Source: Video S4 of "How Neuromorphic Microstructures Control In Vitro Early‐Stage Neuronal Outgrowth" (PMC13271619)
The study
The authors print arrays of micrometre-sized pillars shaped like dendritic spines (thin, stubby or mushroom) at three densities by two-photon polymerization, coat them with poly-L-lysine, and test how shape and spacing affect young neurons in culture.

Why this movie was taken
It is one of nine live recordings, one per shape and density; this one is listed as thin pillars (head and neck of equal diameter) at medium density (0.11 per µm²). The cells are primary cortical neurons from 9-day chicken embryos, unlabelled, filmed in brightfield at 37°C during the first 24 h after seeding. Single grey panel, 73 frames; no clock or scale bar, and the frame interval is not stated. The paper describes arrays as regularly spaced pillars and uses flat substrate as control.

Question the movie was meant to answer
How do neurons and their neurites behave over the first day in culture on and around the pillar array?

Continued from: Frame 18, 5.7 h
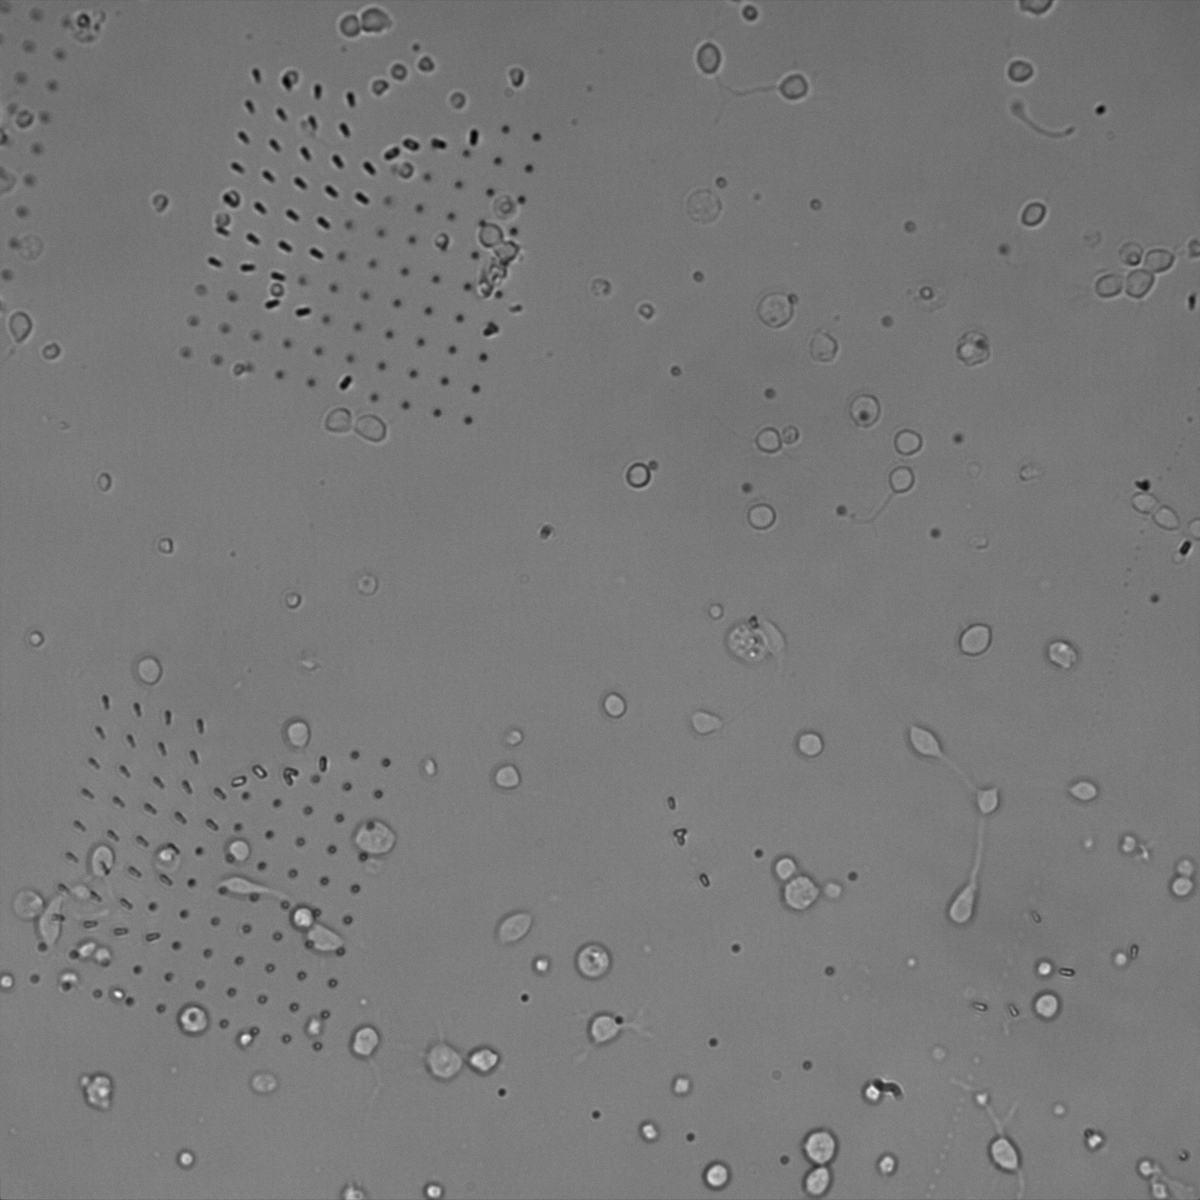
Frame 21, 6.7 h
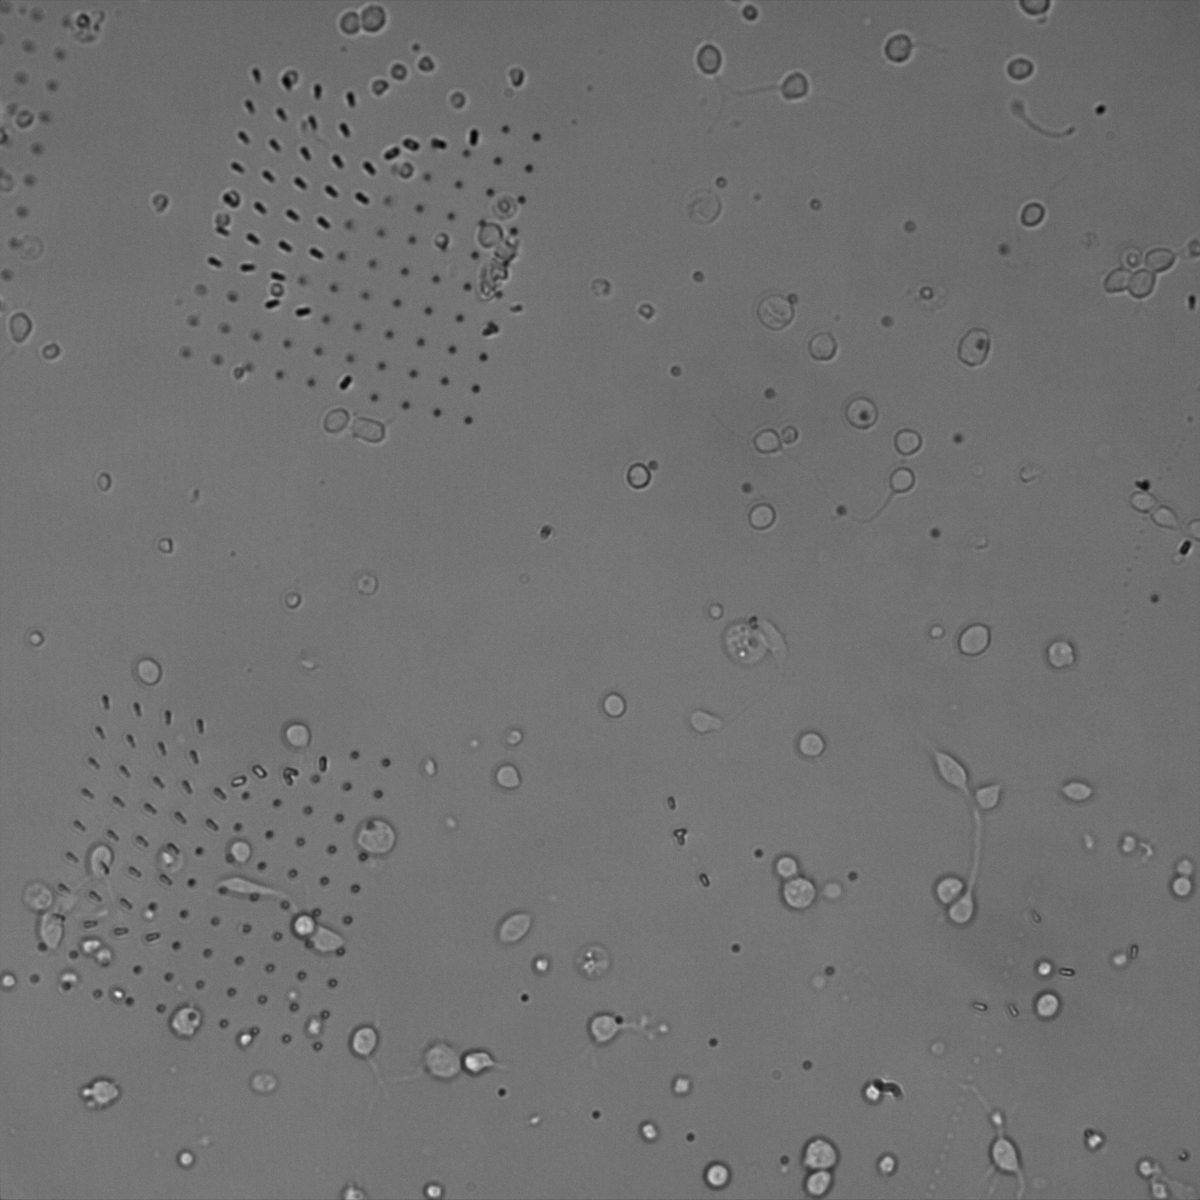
The neurons keep converting contacts into movement. In the chain, the upper soma advances again, mostly between 6.0 and 6.3 h, and draws up beside the triangular cell while a thin process now trails behind it. Its leading process seems to run past that cell into the link with the lowest neuron, so the triangular cell may be less a relay than I described, though brightfield can't resolve overlapping membranes. This resembles soma translocation along a process. The round cell beside the lowest soma is a new arrival.

On the sparse grid, the neurite still curves to its pillar, but its spur is gone, arguing against stable branching. A second neuron across the gap puts out a thin process toward the same pillar and nearly reaches it by 6.7 h, so the pillar may capture more than one growth cone, or the two processes may find each other. Near the large granular cell, the pointed neuron's fine process still lines up with the tail of the cell beside it.

Toward the lower edge, an isolated round cell abruptly loses its refractile outline between 6.3 and 6.7 h and becomes a flat, granular remnant, probably by lysis or late death. The blebbing cell on the sparse grid is smooth, making early death less likely there.

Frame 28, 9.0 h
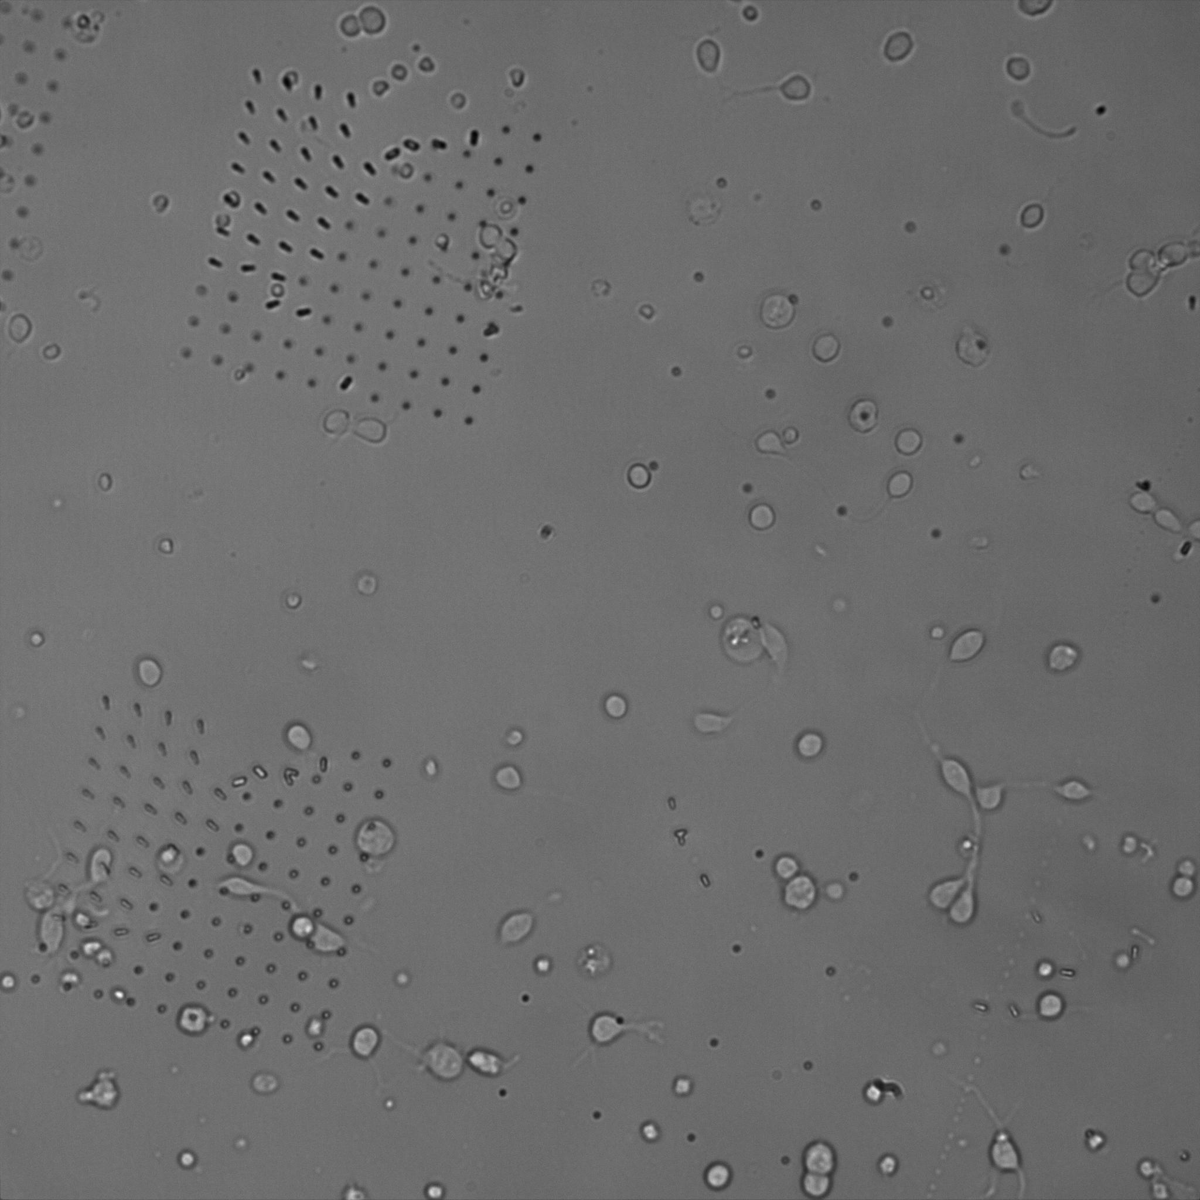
Two neurons on the sparse grid now meet at one pillar. The neighbour's thin process reaches the pillar by about 7.3 h, where the first neuron's neurite already ends, and the two persist as one continuous line. The neighbour's soma tapers toward it, as expected if the process carries tension. From here the pillar, the opposing neurite or both could provide the hold.

The open-substrate chain is becoming a branched hub, while its somata have nearly stopped moving. The round cell that arrived beside the lowest soma draws into a teardrop by about 8.0 h, pointing into the same link. It may be following or adhering to that neurite instead of polarizing alone. The fourth neuron's fine process becomes a distinct, straight connection to the triangular cell by 8.7 h, consistent with a load-bearing contact. Above, an oval cell becomes a spindle and extends a thread toward the upper neuron's trailing process; whether they touch is unclear.

Near the large granular cell, the pointed neuron's process stays thin but continues to line up with its neighbour's tail, so that contact has lasted for hours. The bottom neuron again shows two upper processes, so its earlier bias wasn't lasting commitment.

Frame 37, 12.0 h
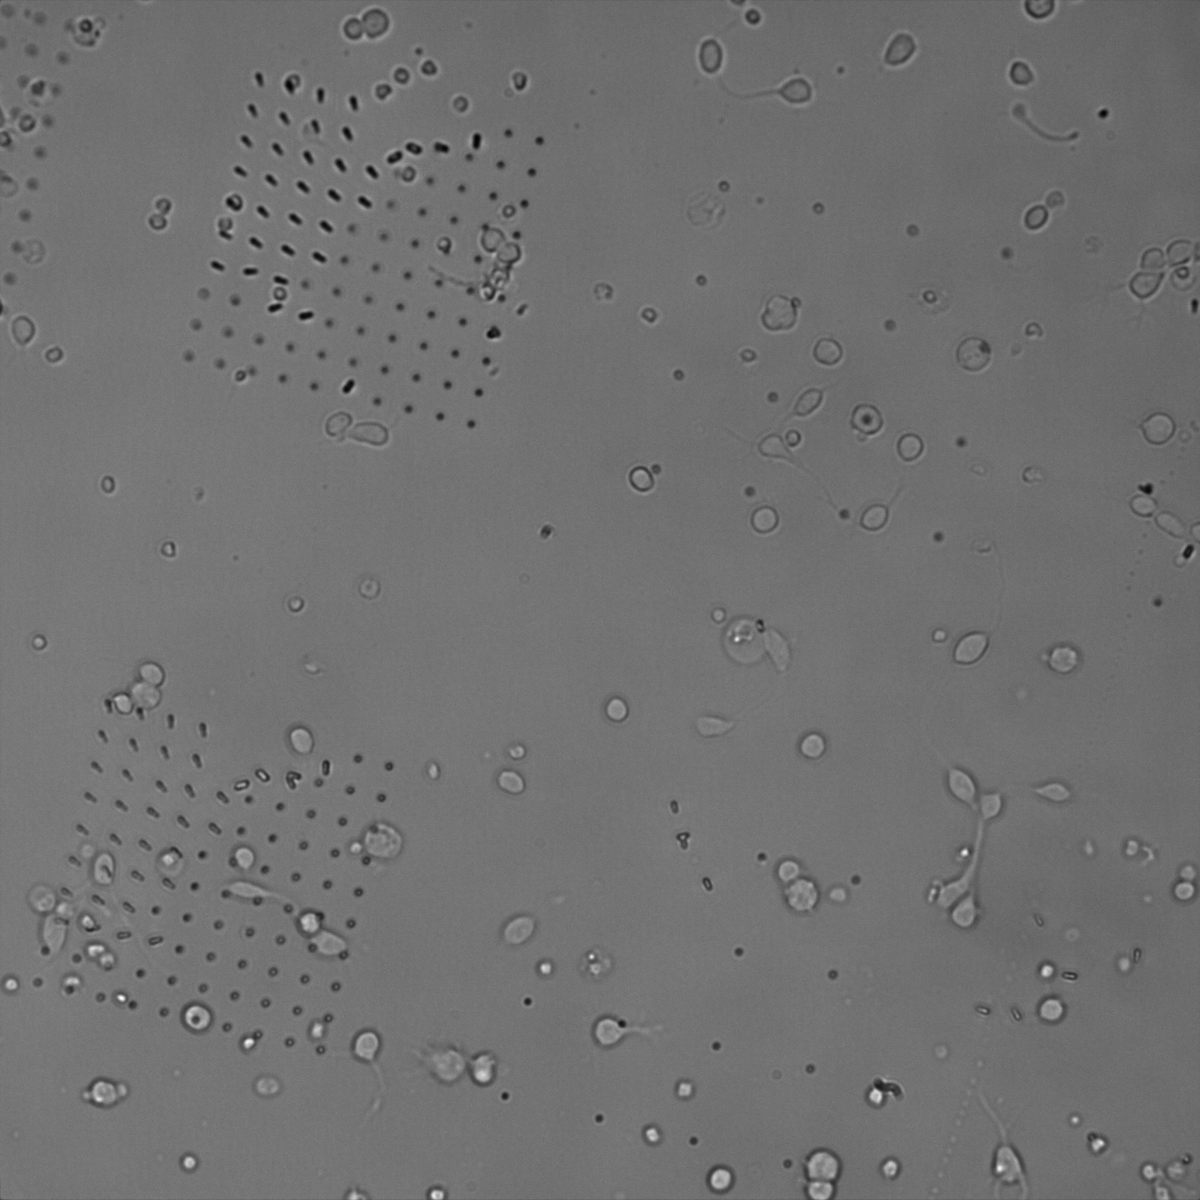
The clearest progress is on the sparse grid, where a neuron moves its soma along its own neurite. It covers about one soma diameter between 10.3 and 11.3 h, then slows, and by 12.0 h has halved its distance to the pillar, with a short process trailing behind. The neighbour's process was already at that pillar before the soma moved, so the pillar, the opposing neurite or both could be the anchor. In migrating neurons generally, tension in the leading process and loss of rear adhesion together move the soma [PMC7490296], and both fit here. A spindle cell arrives beside the neighbour at 11.3 h with a thread to it.

The large round soma above briefly pinches into two lobes at 11.7 h and is nearly whole again by 12.0 h, either a large bleb or an abortive division.

The open-substrate hub keeps its thick central link, while its upper soma shifts back and forth without net advance, suggesting balanced tension. The fourth neuron's link fades after 11.3 h, yet its soma keeps creeping toward the triangular cell, about two diameters since the start, so attachment probably persists. The oval cell keeps a faint lower line to the hub and sends a second thread the opposite way, up to a small body on the sparse grid.

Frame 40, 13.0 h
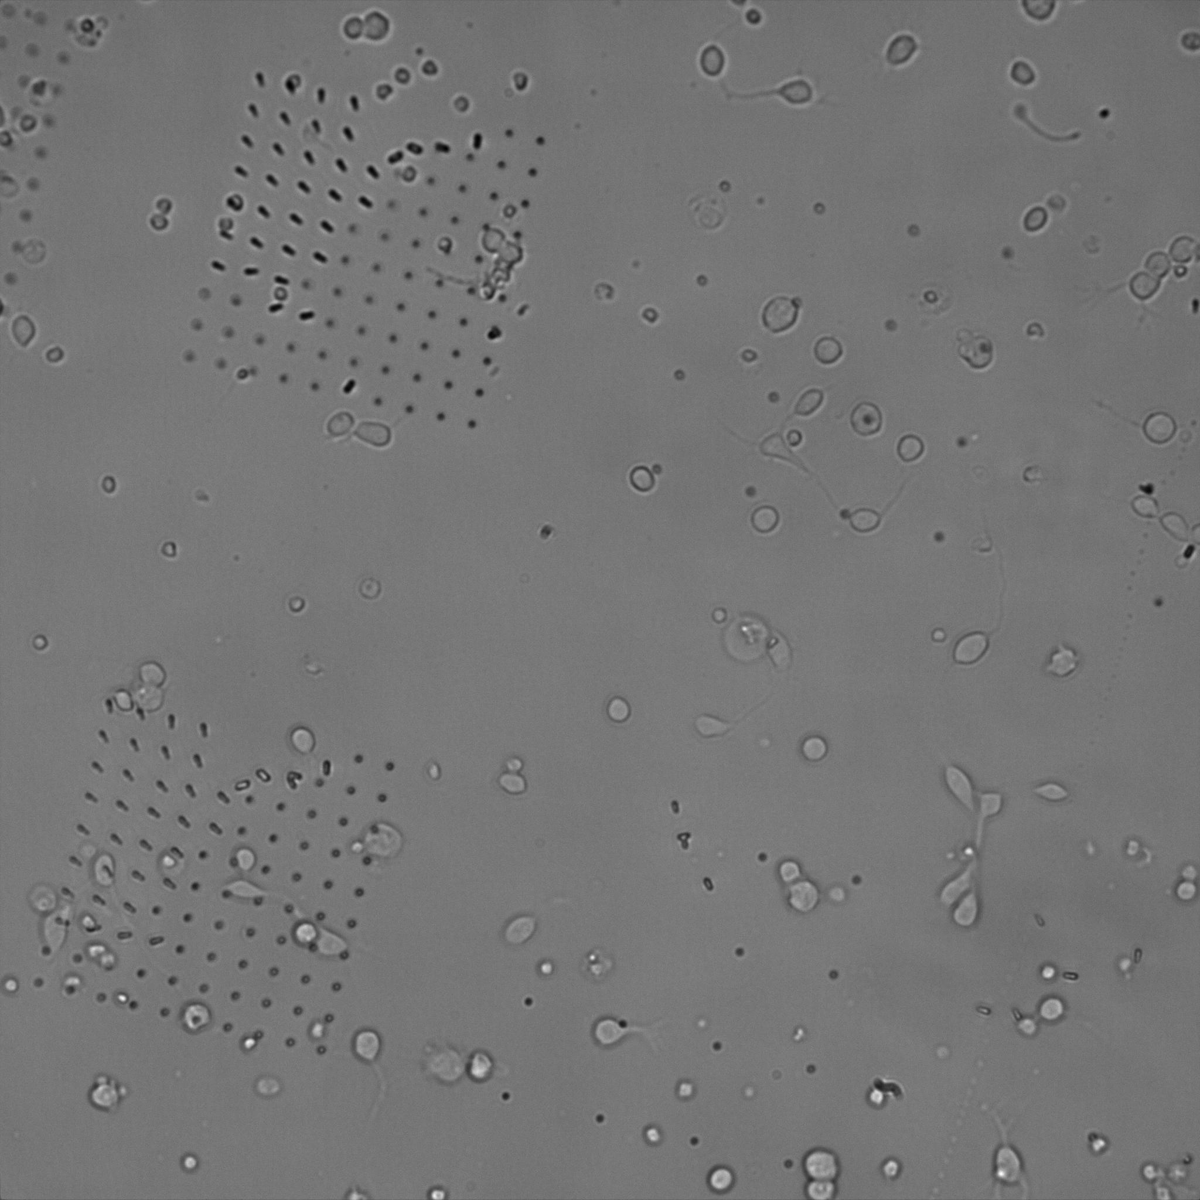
The sparse-grid neuron completes its move to the pillar, more slowly than before. Its soma creeps forward by about half a diameter and turns from an upright teardrop into an oval aligned with the pillar, until its leading end almost touches it, while its rear process lengthens behind. That fits actomyosin pulling the soma toward a firm anchor, though the neighbour's neurite ending there could supply part of the hold.

Farther out on the grid, a newly arrived round neuron breaks symmetry quickly: its process exceeds one soma diameter by 13.0 h. The oval cell's winding upper neurite now shows a fine extension beyond the small body it has reached, probably growth-cone exploration.

In the open-substrate hub, the upper soma becomes more slender and backs off slightly, its trailing process fades, and the central link thins. The fourth neuron shortens its visible processes, so the hub's tension is being redistributed. The cell over another pillar that blebbed and recovered earlier abruptly becomes irregular again after 12.7 h, suggesting cortical stress; neuronal cell lines can recover even from marked blebbing [PMC10329692].

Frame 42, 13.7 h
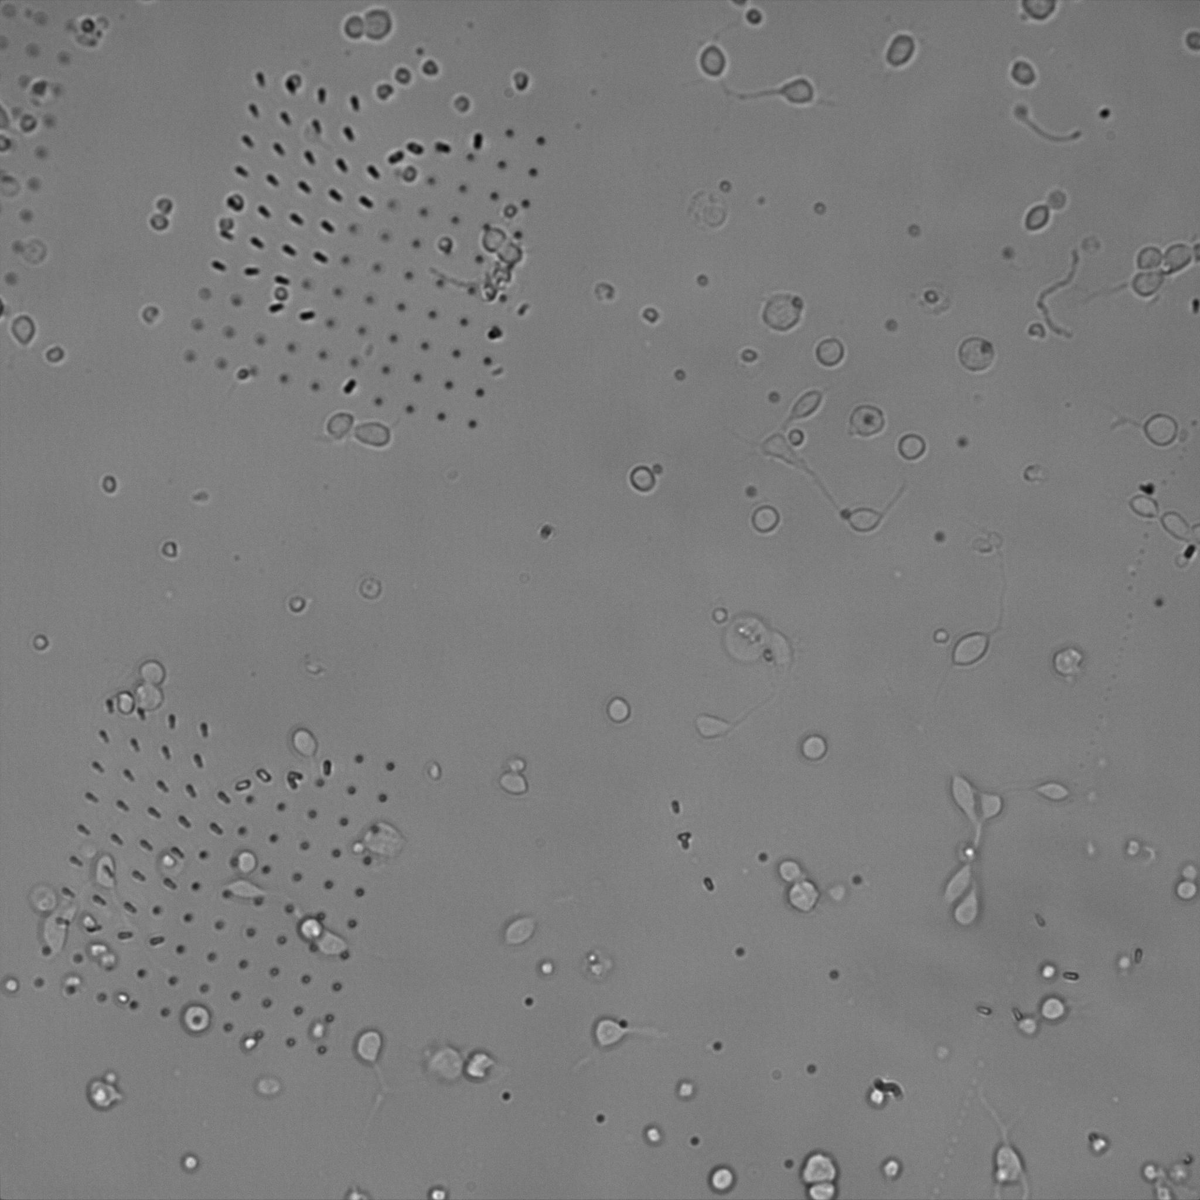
The neurons keep rebalancing: somata that had been moving settle while neurites are replaced. At its pillar, the sparse-grid soma holds position and its rear process shortens slightly, so translocation has stalled, probably because it has reached the anchor. The neighbour's neurite still ends there, while the spindle cell beside that neighbour sharpens at both ends.

The round neuron that had just polarized still carries a process of about a soma diameter, but it no longer advances. Rapid outgrowth has therefore given way to a pause, as is common while a growth cone gains or loses its grip. The oval cell with the winding upper neurite keeps a fine lower process toward the hub, so it stays bipolar. Near the lower edge, another neuron regrows a second process while keeping its longer one.

In the hub, the triangular cell rounds and meets the upper soma. The fourth neuron again shows a thread toward the triangular cell, so its faded link may be renewed. The irregular cell over another pillar is smooth by 13.3 h, weakening any suggestion of death.

